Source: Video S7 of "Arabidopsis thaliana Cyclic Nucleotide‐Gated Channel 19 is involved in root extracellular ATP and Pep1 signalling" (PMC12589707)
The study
The authors ask whether the plasma membrane channel subunit CNGC19 takes part in calcium signalling in Arabidopsis thaliana roots in response to two damage signals, extracellular ATP and the peptide Pep1. They image roots of wild type (Col-0) and of the cngc19-1 loss-of-function mutant.

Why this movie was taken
It belongs to the Pep1 experiments and shows the control treatment in one representative Col-0 (wild-type) root. The root expresses GCaMP3 in the cytosol (35S promoter), a single-colour calcium reporter shown in green, brighter when cytosolic free calcium rises. At 50 s, 1 µL of control solution without Pep1 (half-strength MS liquid medium, pH 5.6, 1% sucrose) was added directly to the root tip. Single panel, fluorescence microscopy, one image every 5 s; the printed clock runs from 0 to 4 min 45 s. The tip points downwards. Scale bar 250 µm.

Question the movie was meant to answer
Does cytosolic calcium in a wild-type root tip change when control solution is added, and if so when, where and by how much?

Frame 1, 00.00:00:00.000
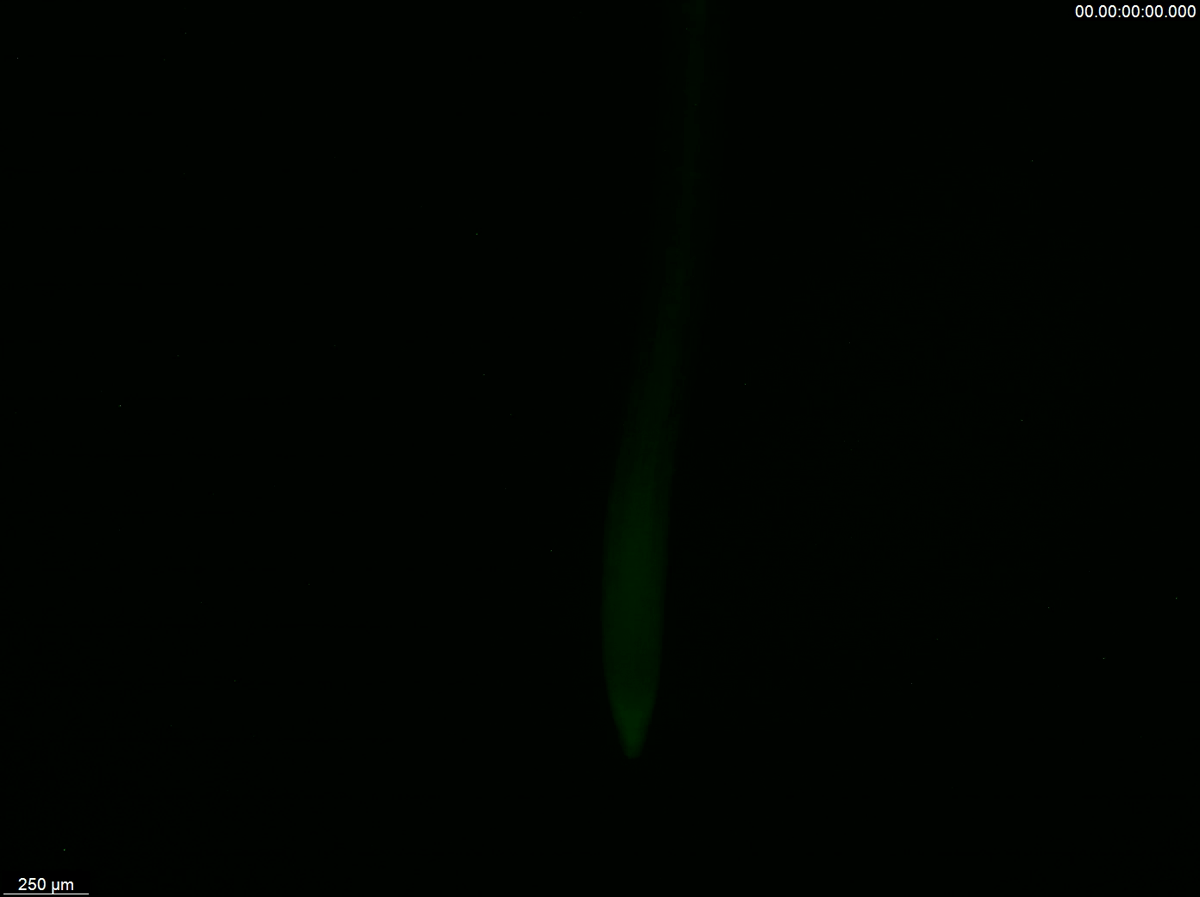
The wild-type root cells are at rest, holding cytosolic free calcium low, so GCaMP3 glows only faintly along the organ 50 s before anything is added. In plant cells generally, Ca²⁺-ATPases and exchangers keep the cytosol near 100 nM, against far higher concentrations in the wall and vacuole, so opening channels such as CNGCs lets calcium rush in within seconds. Pep1, a peptide released on damage, is known to trigger such influx through its receptors PEPR1 and PEPR2; the study asks whether CNGC19 contributes.

This root will get the carrier medium alone. That still matters, because a droplet touches the tip and may briefly shift osmolarity, pH or ion supply, and root cells can answer touch or osmotic change with calcium transients. Any rise here sets what cannot be credited to Pep1.

At baseline, the reporter is brightest in the root cap at the very tip, moderate through the meristem, and fades shootward where cells elongate. That gradient need not mean higher calcium at the tip: GCaMP3 is not ratiometric, and small, cytoplasm-rich meristem cells probably pack in more reporter than vacuolated elongated ones, while 35S activity also varies between tissues. Each region is therefore best compared with its own starting level.

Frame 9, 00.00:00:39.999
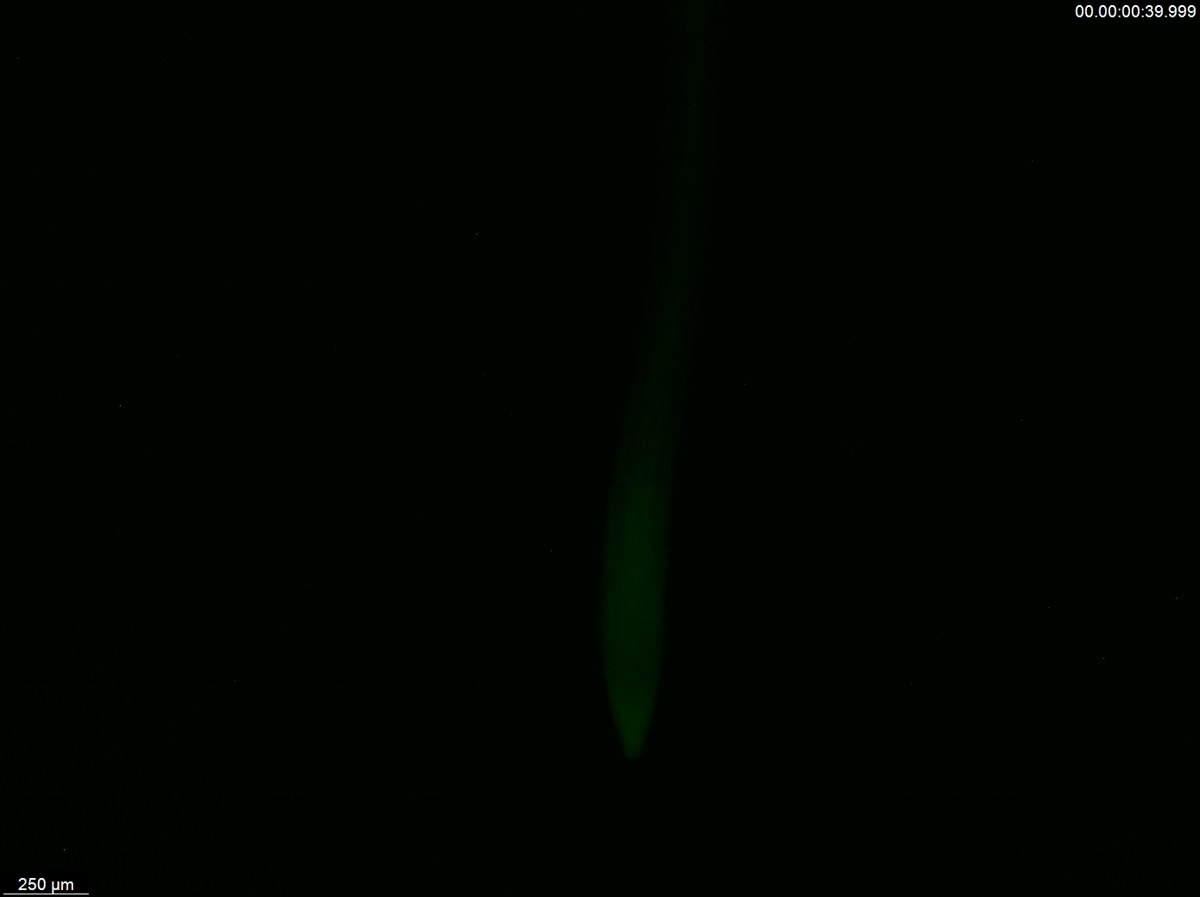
The root cells hold their resting calcium steady through these 40 s, still 10 s before the control solution arrives: GCaMP3 stays equally faint in cap, meristem and elongating cells, with no flash or travelling wave in any of them. Leak of Ca²⁺ into the cytosol is therefore probably matched by pumping out, although fluorescence reports only the net balance, not the two fluxes.

The steadiness also shows that neither mounting nor repeated excitation light is driving a visible calcium response, and that the reporter is not noticeably bleaching. A tissue-wide rise soon after 50 s could thus reasonably be linked to the droplet. Small fluctuations in single cells, which are known from other root imaging, could still be missed at this low brightness and magnification.

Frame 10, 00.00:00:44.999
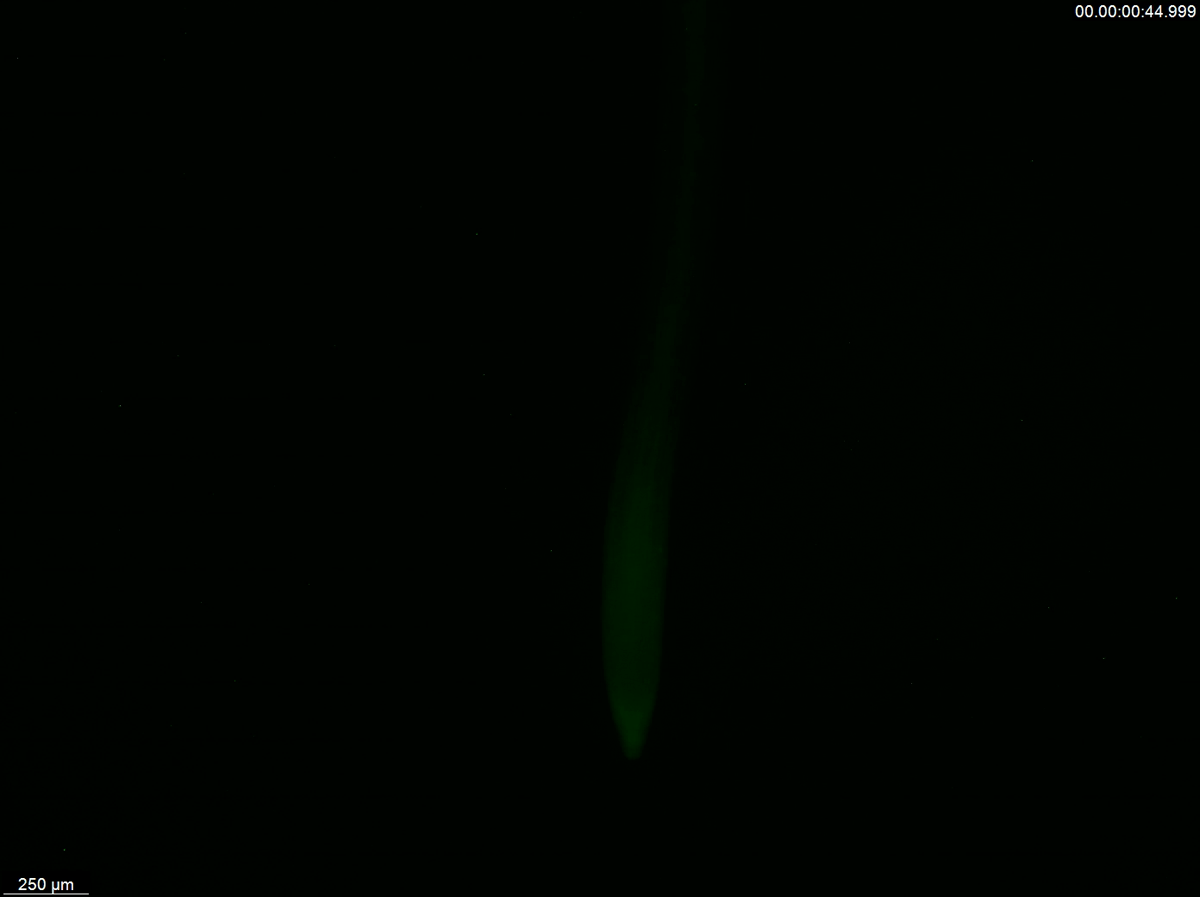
The root cells are still at resting calcium 5 s before the control solution is due: GCaMP3 in the cap, meristem and elongating cells is indistinguishable from the previous frame, and no region has begun to brighten. The tip has not moved either, so nothing suggests the root has already been touched or bent, which in other Arabidopsis root studies is enough to raise cytosolic calcium.

This is the last image expected before the addition, so it closes the baseline against which each zone can be judged. With one image every 5 s, a calcium rise that starts on contact should be caught in the next one or two frames, but its exact onset, and the order in which neighbouring cells respond if they do so within a few seconds, could not be resolved.

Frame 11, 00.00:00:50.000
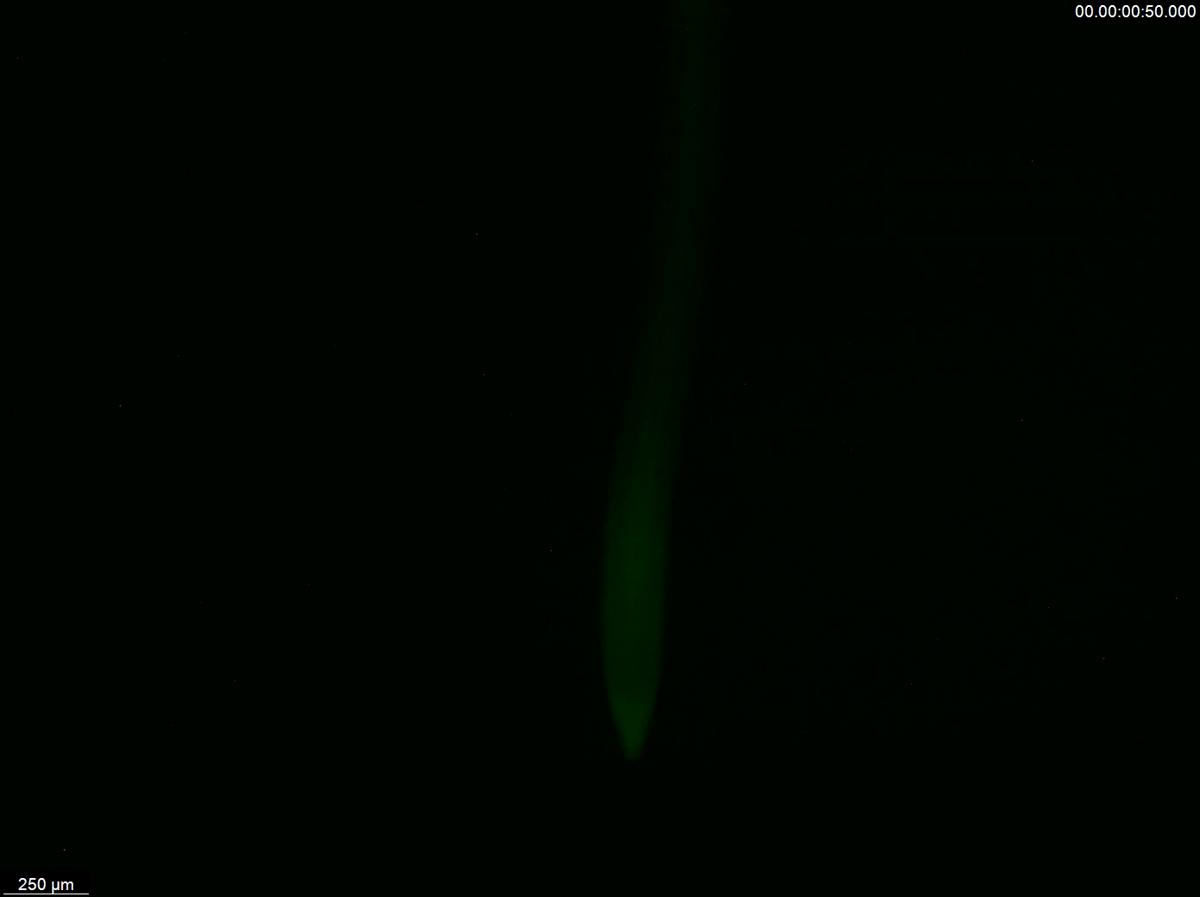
The root cells show no calcium response that can be separated from the background at 50 s, the moment the control solution is due. All zones brighten together in this single image: the cap and meristem by roughly a tenth, and the faint older root by proportionally more, because a similar small amount of light is added everywhere. The cell-free surroundings lift as well. GCaMP3 sits only in the cytosol and channel opening would not lift bare medium, so this is probably stray light scattered by the root while the droplet is being delivered, and not calcium entry. The same one-image lift comes just before the liquid in the study's companion recordings.

The root holds its position and outline, so it has not been visibly pushed or bent, and the liquid has probably not yet reached it. The absence of a separable rise here therefore does not show that the root ignores the carrier medium; the next few images will test that, provided each zone is compared with the background beside it.

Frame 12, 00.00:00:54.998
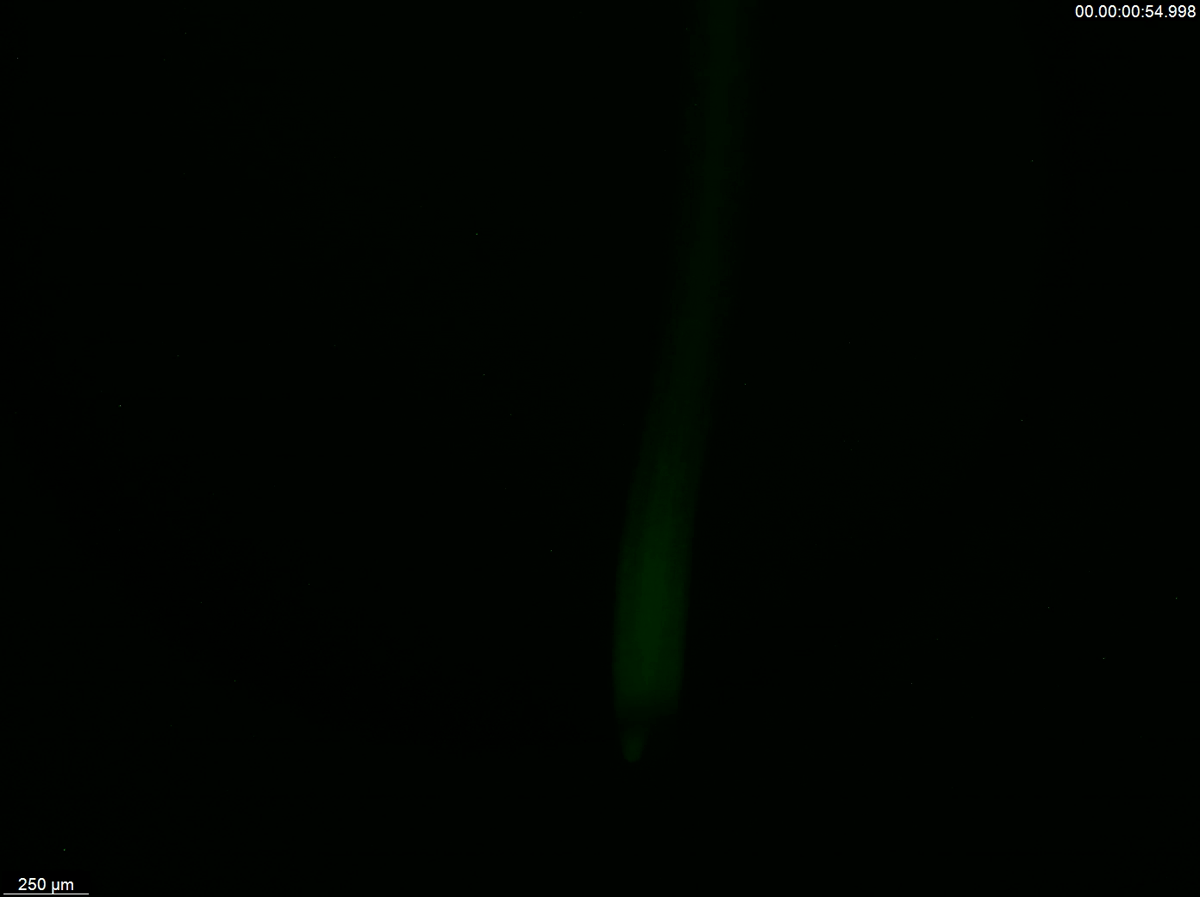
The control solution has now reached the root, and its cells show no calcium rise that can be separated from the droplet's optical effects. GCaMP3 signal in the meristem steps up by about a third, the elongating cells gain only a few per cent, and the very faint older root gains by half or more. At the same moment the root looks up to a quarter wider and sits about 50-70 µm aside, while the extreme tip keeps nearly its place beyond a dim, step-like break. Living root cells could not swell that much in 5 s. The curved outline of the droplet runs through the cap, so its edge bends the light there, and the break is unlikely to be an injury.

The meristem gain may therefore be optical, although early Ca²⁺ entry caused by touch or an osmotic shift cannot be excluded: in other GCaMP3 roots a drop of plain half-strength medium can raise cytosolic calcium (PMC7503278). The cap does not flash; it loses more than half its signal, which need not mean calcium fell there. A real response should build, spread between cells or decay independently of the distortion.

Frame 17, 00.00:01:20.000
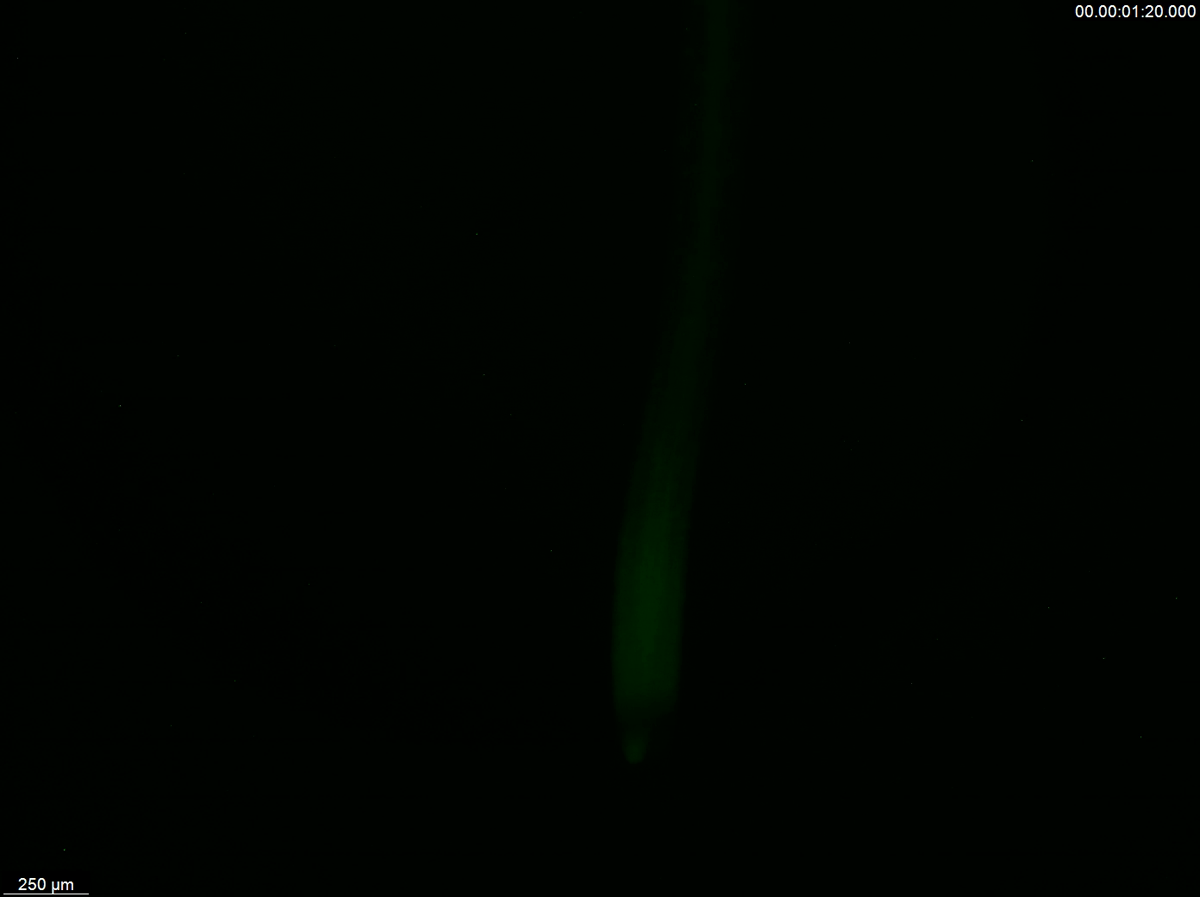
The root cells still mount no calcium flash or shootward wave 30 s after the control solution was due. GCaMP3 across most of the meristem remains about a third above rest, while nearer the cap the gain has already shrunk from about 30% to 20%; nowhere does it build further. Touch-evoked calcium rises in other Arabidopsis root tips form a rapid peak that then decays (PMC7570281), so a step that arrives complete with the liquid and sinks only slowly is not a typical touch transient. The apparent widening and sideways offset shrink alongside it, so the liquid around the root is the likelier cause, although a modest calcium rise that fades slowly cannot be ruled out.

The break near the cap softens gradually while the extreme tip stays faint and intact, which fits a droplet edge settling or spreading, and not damaged cells. So far, any osmotic, pH or mechanical disturbance from the carrier has been too weak to open enough Ca²⁺ channels, or was buffered and pumped away too well, for a separable tissue-wide signal to show.

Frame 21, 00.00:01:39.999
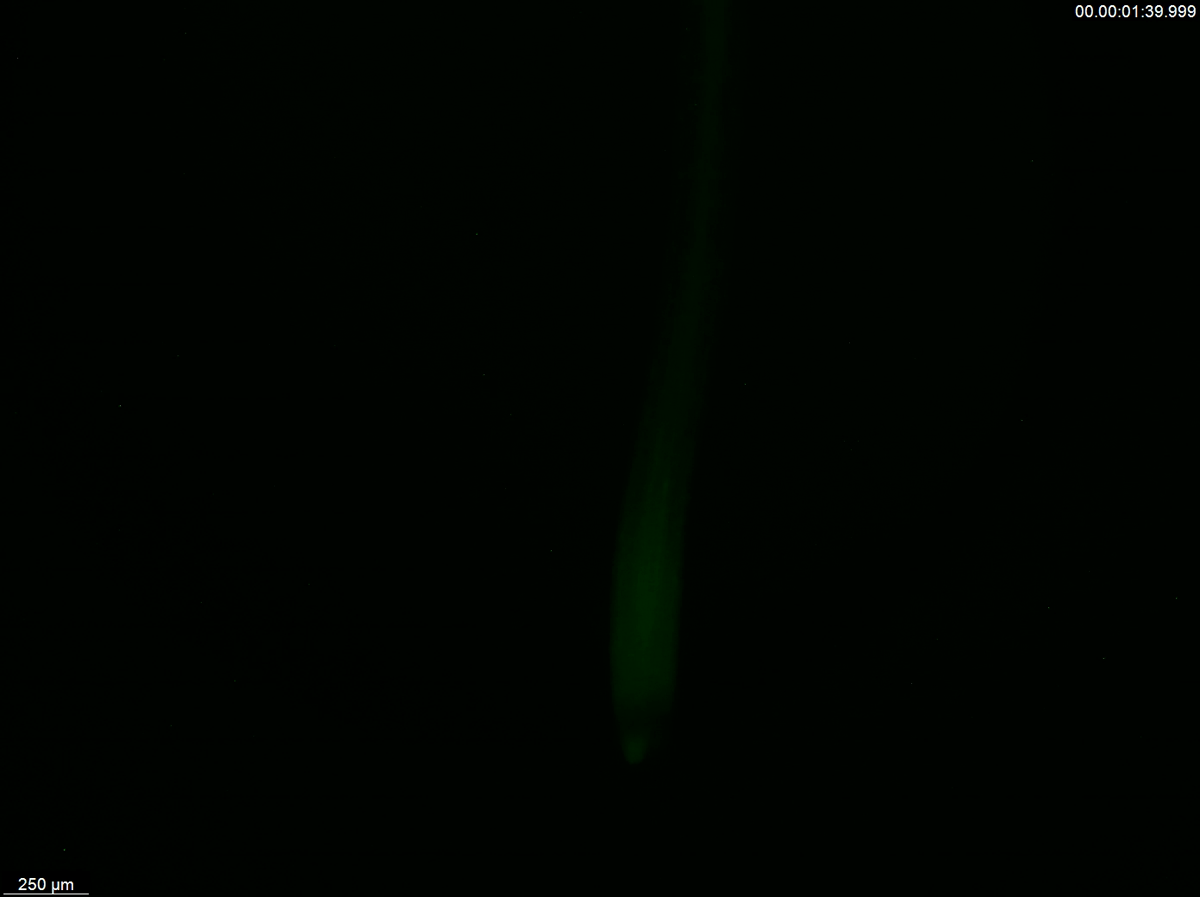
The root cells let no new calcium signal appear 50 s after the control solution was due, and the gain that came with the liquid is fading. GCaMP3 in the main meristem has slipped from about a third above rest to a little under 30%, and nearer the cap to about 15%, while the elongating cells are within a few per cent of rest. No wave moves shootward. In aequorin seedlings, calcium climbs after Pep1 to a peak near 140 s (PMC5281638), so a falling signal here covers the time when a peptide response would be rising. With no Pep1 for PEPR1 and PEPR2 to bind, their signalling probably stays unengaged by the treatment, although the movie does not report receptor activity.

The root's sideways offset also shrinks, and the dim band between meristem and extreme tip begins to blend in. That shared, slow change without any calcium flash fits the liquid continuing to settle, and argues further against injured cap cells, since wounding usually evokes a strong, spreading calcium rise.

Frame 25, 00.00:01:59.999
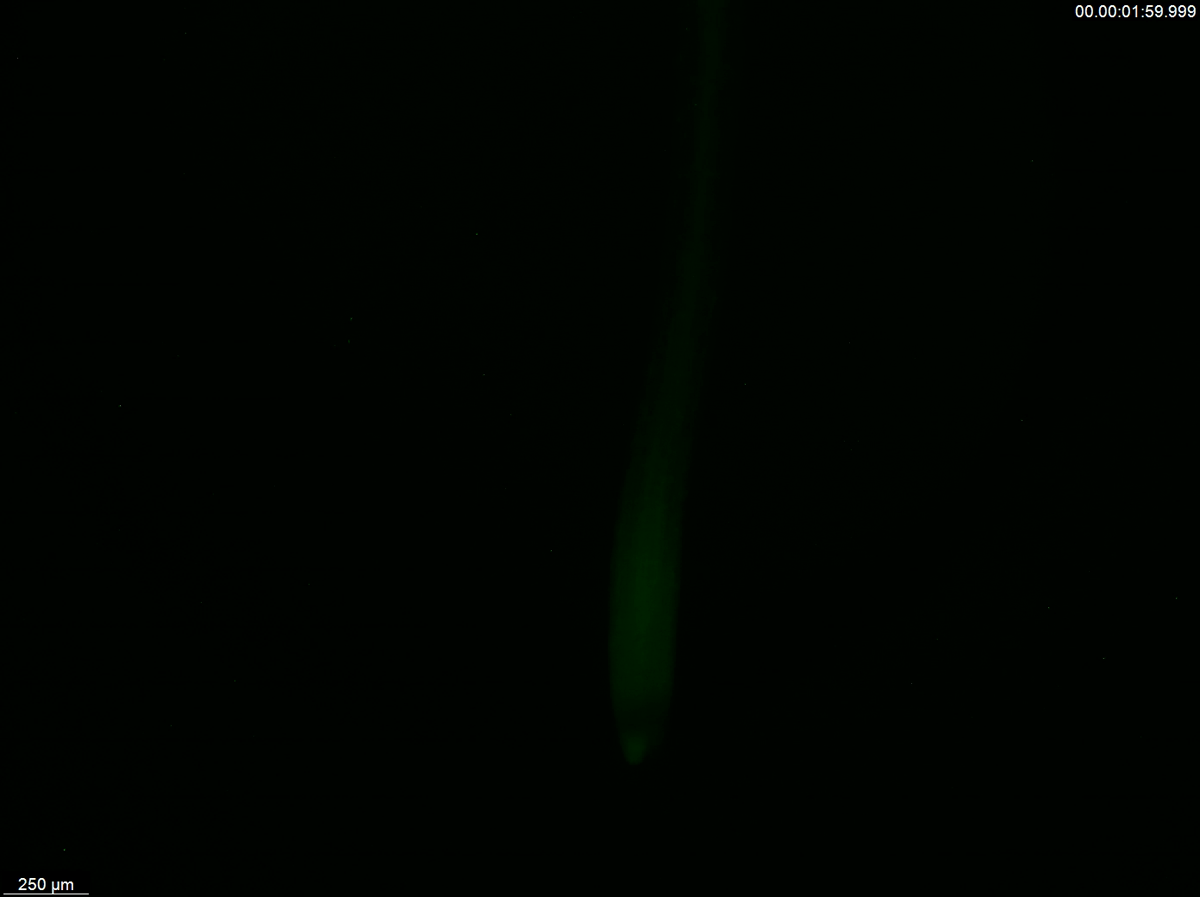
The root cells produce no new calcium rise through 70 s after the control solution was due, and the meristem continues its slow return. GCaMP3 there is now about a quarter above rest, and less than a tenth above it next to the cap; the elongating cells are close to rest, and neither the cap nor any other zone flashes or sends a wave shootward. A delayed response to the carrier therefore becomes less likely, including one that might start once solutes have diffused through the cell walls into the outer tissues.

Such a response would have been plausible. In other GCaMP3 roots a drop of half-strength medium gave a delayed, smaller rise than ATP, attributed to touch or hypo-osmotic stress (PMC7503278). This root shows no comparable delayed climb, perhaps because the carrier's sugar, ions and pH were close to what it was already growing in, though the growth conditions are not given here.

The dim band above the extreme tip blends in slightly more, as expected of settling liquid. Small responses in single cells remain below what this image can show.

